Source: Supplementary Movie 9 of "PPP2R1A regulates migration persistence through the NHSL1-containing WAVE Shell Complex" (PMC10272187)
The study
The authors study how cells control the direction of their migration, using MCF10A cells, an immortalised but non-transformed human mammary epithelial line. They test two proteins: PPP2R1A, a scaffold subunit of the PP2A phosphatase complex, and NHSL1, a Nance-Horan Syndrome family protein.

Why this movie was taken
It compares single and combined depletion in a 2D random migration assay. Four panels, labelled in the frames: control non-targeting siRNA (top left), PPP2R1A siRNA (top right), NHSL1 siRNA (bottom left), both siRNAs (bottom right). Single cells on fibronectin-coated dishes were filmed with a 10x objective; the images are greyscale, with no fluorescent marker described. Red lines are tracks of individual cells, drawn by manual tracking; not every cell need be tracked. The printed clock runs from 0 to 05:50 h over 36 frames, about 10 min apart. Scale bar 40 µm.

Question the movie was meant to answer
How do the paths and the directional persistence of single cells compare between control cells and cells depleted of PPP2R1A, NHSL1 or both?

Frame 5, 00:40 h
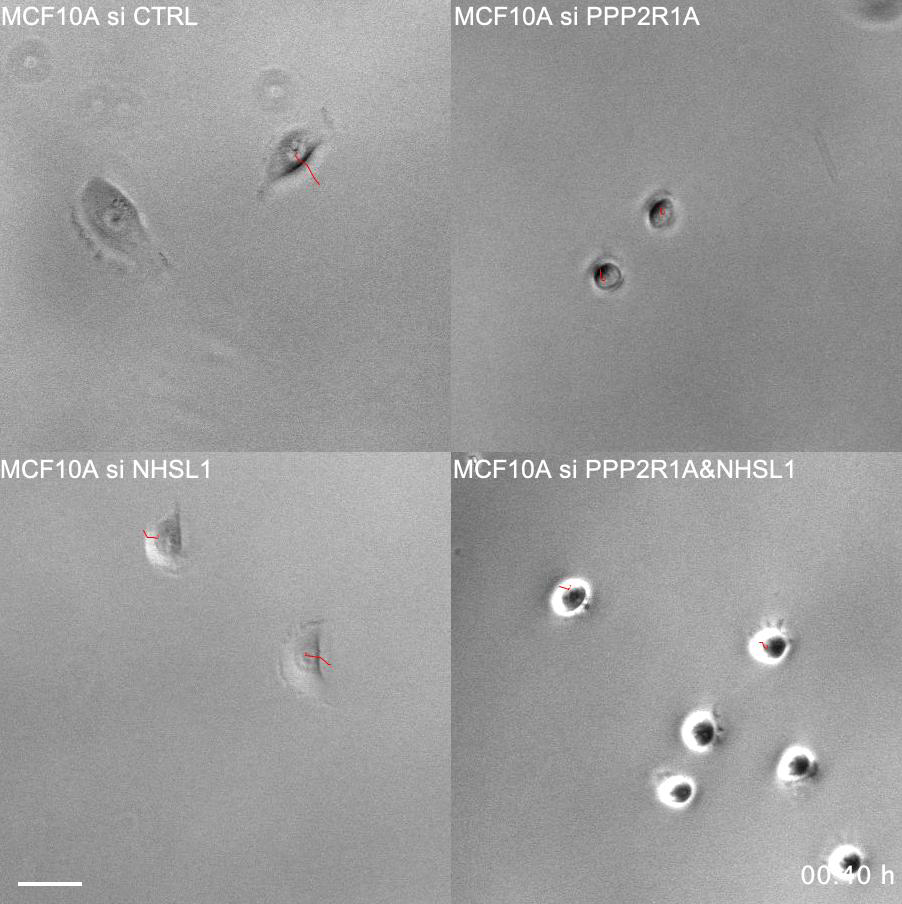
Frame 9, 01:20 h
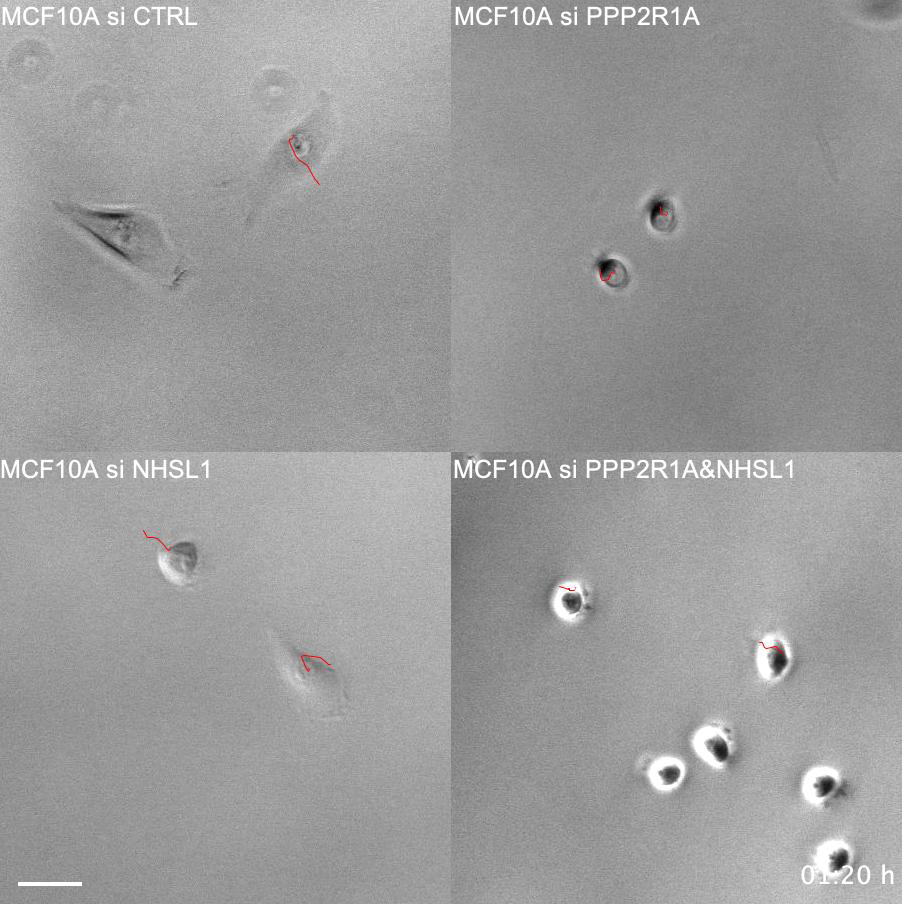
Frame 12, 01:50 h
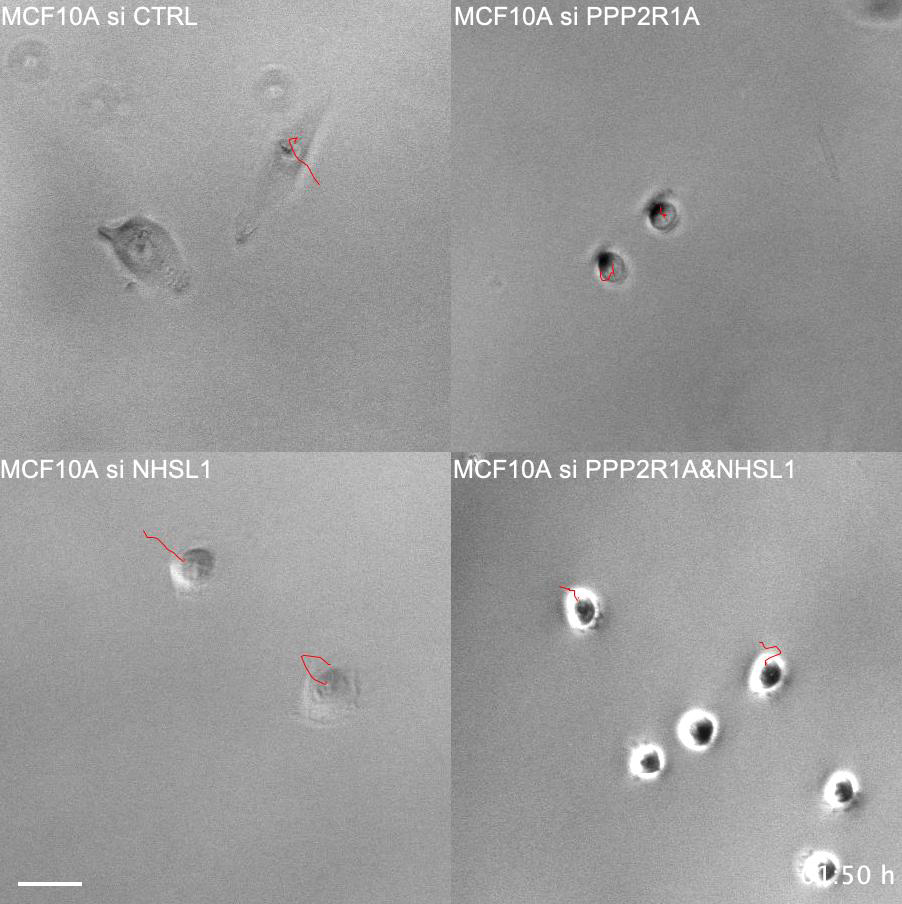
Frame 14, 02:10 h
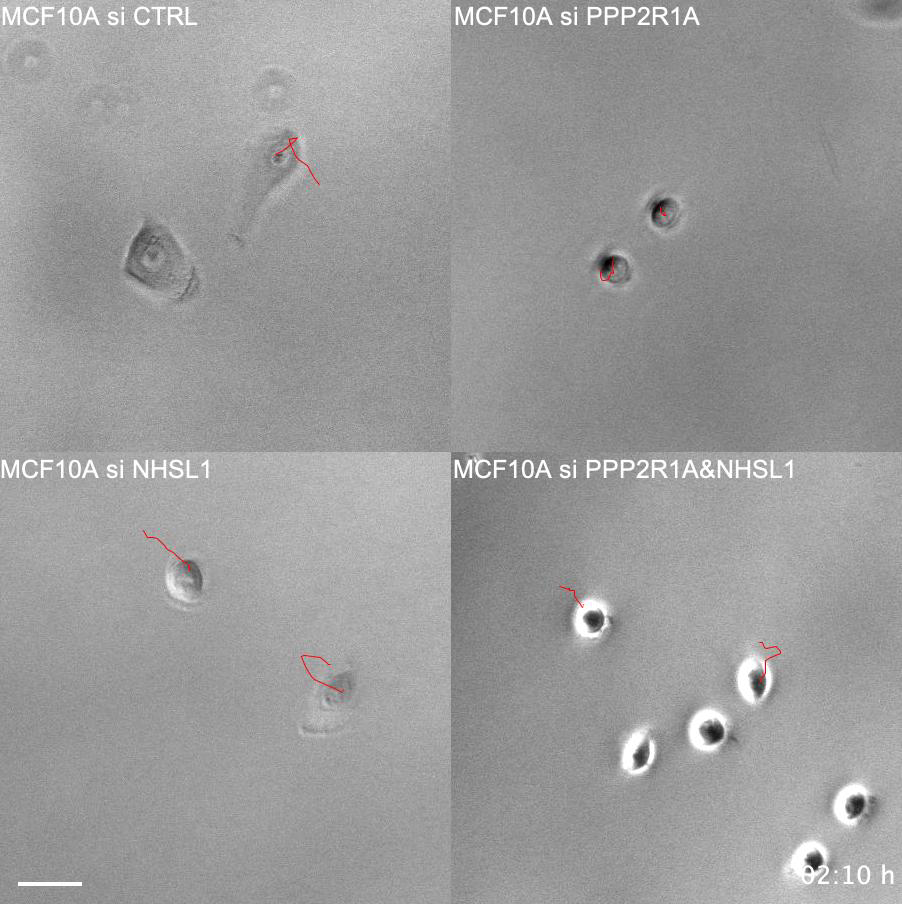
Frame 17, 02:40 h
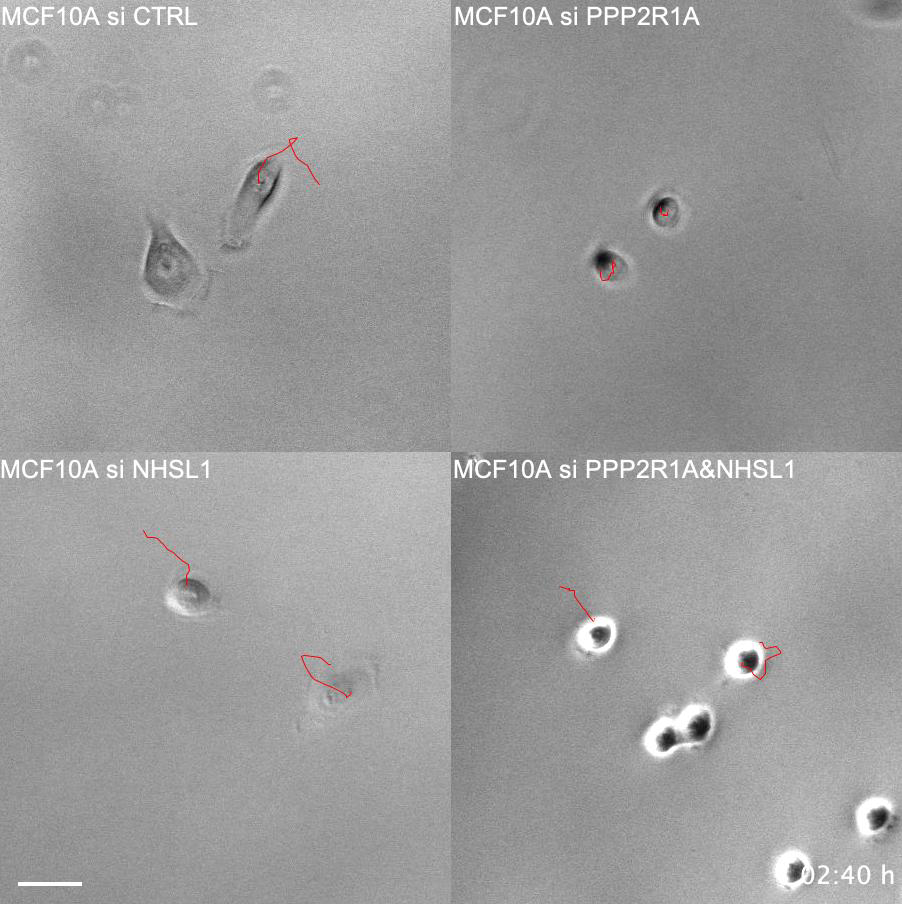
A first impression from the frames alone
Two untracked doubly depleted cells make long, fairly straight runs, unlike the two tracked zigzagging cells. Seen: one untracked cell runs steadily outward from about 00:40 until it nears the field edge around 03:10. By rough eye estimate against the scale bar it goes about 70 µm, with net displacement near 80% of path. Its neighbour crosses the lower field in a different direction, roughly 80 µm over about 5 h, then stalls from about 05:10. Their different directions argue against stage drift. My earlier notes judged this condition mainly from two tracked cells that turn sharply and are mostly near or touching neighbours. Inference: isolated doubly depleted cells can hold a direction while compact, so the zigzags may owe more to encounters than to depletion. Cell-to-cell variation or incomplete knockdown could also explain it. This bears directly on the movie's question and on how the drawn tracks represent the condition.

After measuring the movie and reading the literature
Straight and zigzag cells share one field
Over whole tracks, three of the four unmarked cells lacking both proteins move straighter than the two cells drawn in red, but being alone does not explain it: both drawn cells already zigzag before touching anyone, and one straight runner keeps going after contact.

The doubly depleted panel holds six cells that can be followed, and red lines mark two. The first reader noted that two others, at the right and bottom right, run straighter, and suggested that isolation lets them.

What counts against that comes first. Before first contact, 2 of 2 drawn cells already turn no differently from chance (p about 0.35-0.45), and the straight cell of the contacting group is directed both before and after contact. The upper-left drawn cell reverses at frames 19-23 with the nearest cell centre 65-77 µm away. In Movie 10, 2 of 2 doubly depleted cells turn without contact: one runs straight (0.86) and then loops back, never nearer than 47 µm to another cell; one zigzags (0.24). Knockdown in single cells, and a contact split across replicates, cannot be tested here.

The runs themselves are real. The right-hand cell moves 68 µm net along 85 µm between frames 5 and 20 (0.80; 0.94 with 30-min steps), much straighter than its own steps pointed at random (p=0.0007). The bottom cell covers 73-81 µm less straightly (p=0.012), then slows. A third untracked cell, in the contacting group, makes the longest run, 120-137 µm. The fourth is the least directed of all. Opposed headings, and ratios that survive subtraction of the other cells' motion, argue against drift; a background check failed.

The contrast has limits. One drawn cell is nearly as straight as the bottom cell over 2.5-h windows. The right-hand cell is seen for only 20 frames and then appears to turn at the crop edge beside a newcomer, the one event that fits an encounter effect. The group's straight cell is also slightly less straight after contact (0.78-0.79 before, 0.63-0.67 after).

The simplest account is variation between cells and over time. The published plot for this condition already shows tangles and long straight tracks, with mean persistence not different from control (P=0.26). My mean autocorrelation is lower than the published curve, partly at least from tracking jitter, so I do not claim that this field represents the population.

Seen: 3 of 6 cells hold a direction, and the two drawn ones are less directed over whole tracks. Untested: why. The nearest paper opened is the source itself. What is left is a small caution that red lines show only part of this field, in line with the authors' conclusion.

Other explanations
1. Encounters are the main cause of zigzags (about 7%). For: E turns beside a newcomer (1 event, at the edge); D is a little straighter before contact (0.78-0.79) than after (0.63-0.67), and its heading correlation is higher away from neighbours (0.76 vs 0.57). Against: A reverses at frames 19-23 with nearest centre 65-77 µm away and first comes within 34 µm at frame 30; B zigzags before its first approach; A and B correlate no better away (0.35, 0.00) than near (0.62, 0.22); C is low in both. B's neighbour distances through frame 20 (38-74 µm) largely overlap E's (44-71 µm). In Movie 10 one cell stays at least 47 µm from others yet loops back, another zigzags during frames 30-58 with sampled distances of 49-97 µm. Movie 1: 2 of 2 siPPP2R1A cells at least 128 µm apart loop (0.08, 0.15). Cells outside the crops are unseen.
2. Uneven or incomplete knockdown as a contributor (20-30%, overlaps the best explanation): blots are bulk with residual bands. Untested.
3. Stage drift or flow (under 3%): opposed headings, ratios survive correction; no debris check.
4. Window choice (partly true): E's run is quoted up to just before it turns, and E is seen for only 20 frames, which favours straightness.
5. Attraction of D to neighbours: not tested.

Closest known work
PMC10272187 (source; opened): nearest. Same cells and condition; plots straight and tangled doubly depleted tracks; no split by neighbours. Left as new: only that the two drawn cells of this movie are less directed over whole tracks than 3 of 4 undrawn ones.
PMC8478917 (opened, passages): NHSL1 loss raises persistence in B16-F1; warns that net/path depends on track length and speed. No PPP2R1A co-depletion.
PMC11696792 (opened, passages): NHSL3 loss raises single MCF10A persistence; NHSL1 and NHSL3 co-depletion. Same assay, different partner.
PMC7237209 (abstract in search only): cell-to-cell variability in speed, coupled to persistence, in zebrafish T cells.
PMC3773336 (abstract in search only): contact inhibition of locomotion, the general idea behind the rival.

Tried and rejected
Halo-peak tracking was jittery and lost D and E; replaced by seeded watershed centroids and dark-body centres, D's last three seeds set by hand. Background registration failed. 10-min steps inflate path through body wobble, so 20- and 30-min steps are also given. Scripts in checks stopped early; a check's remainder was finished in a check. Movie 10 tracking failed on wrong start positions and was redone; there the left cell follows the drawn line, the right cell had 12 missed detections of 43 and its track stops following the cell late, so only frames 30-58 are used. My earlier statement that the drawn pair is a low-end sample was too wide: C is lower, and A is not low in 2.5-h windows.

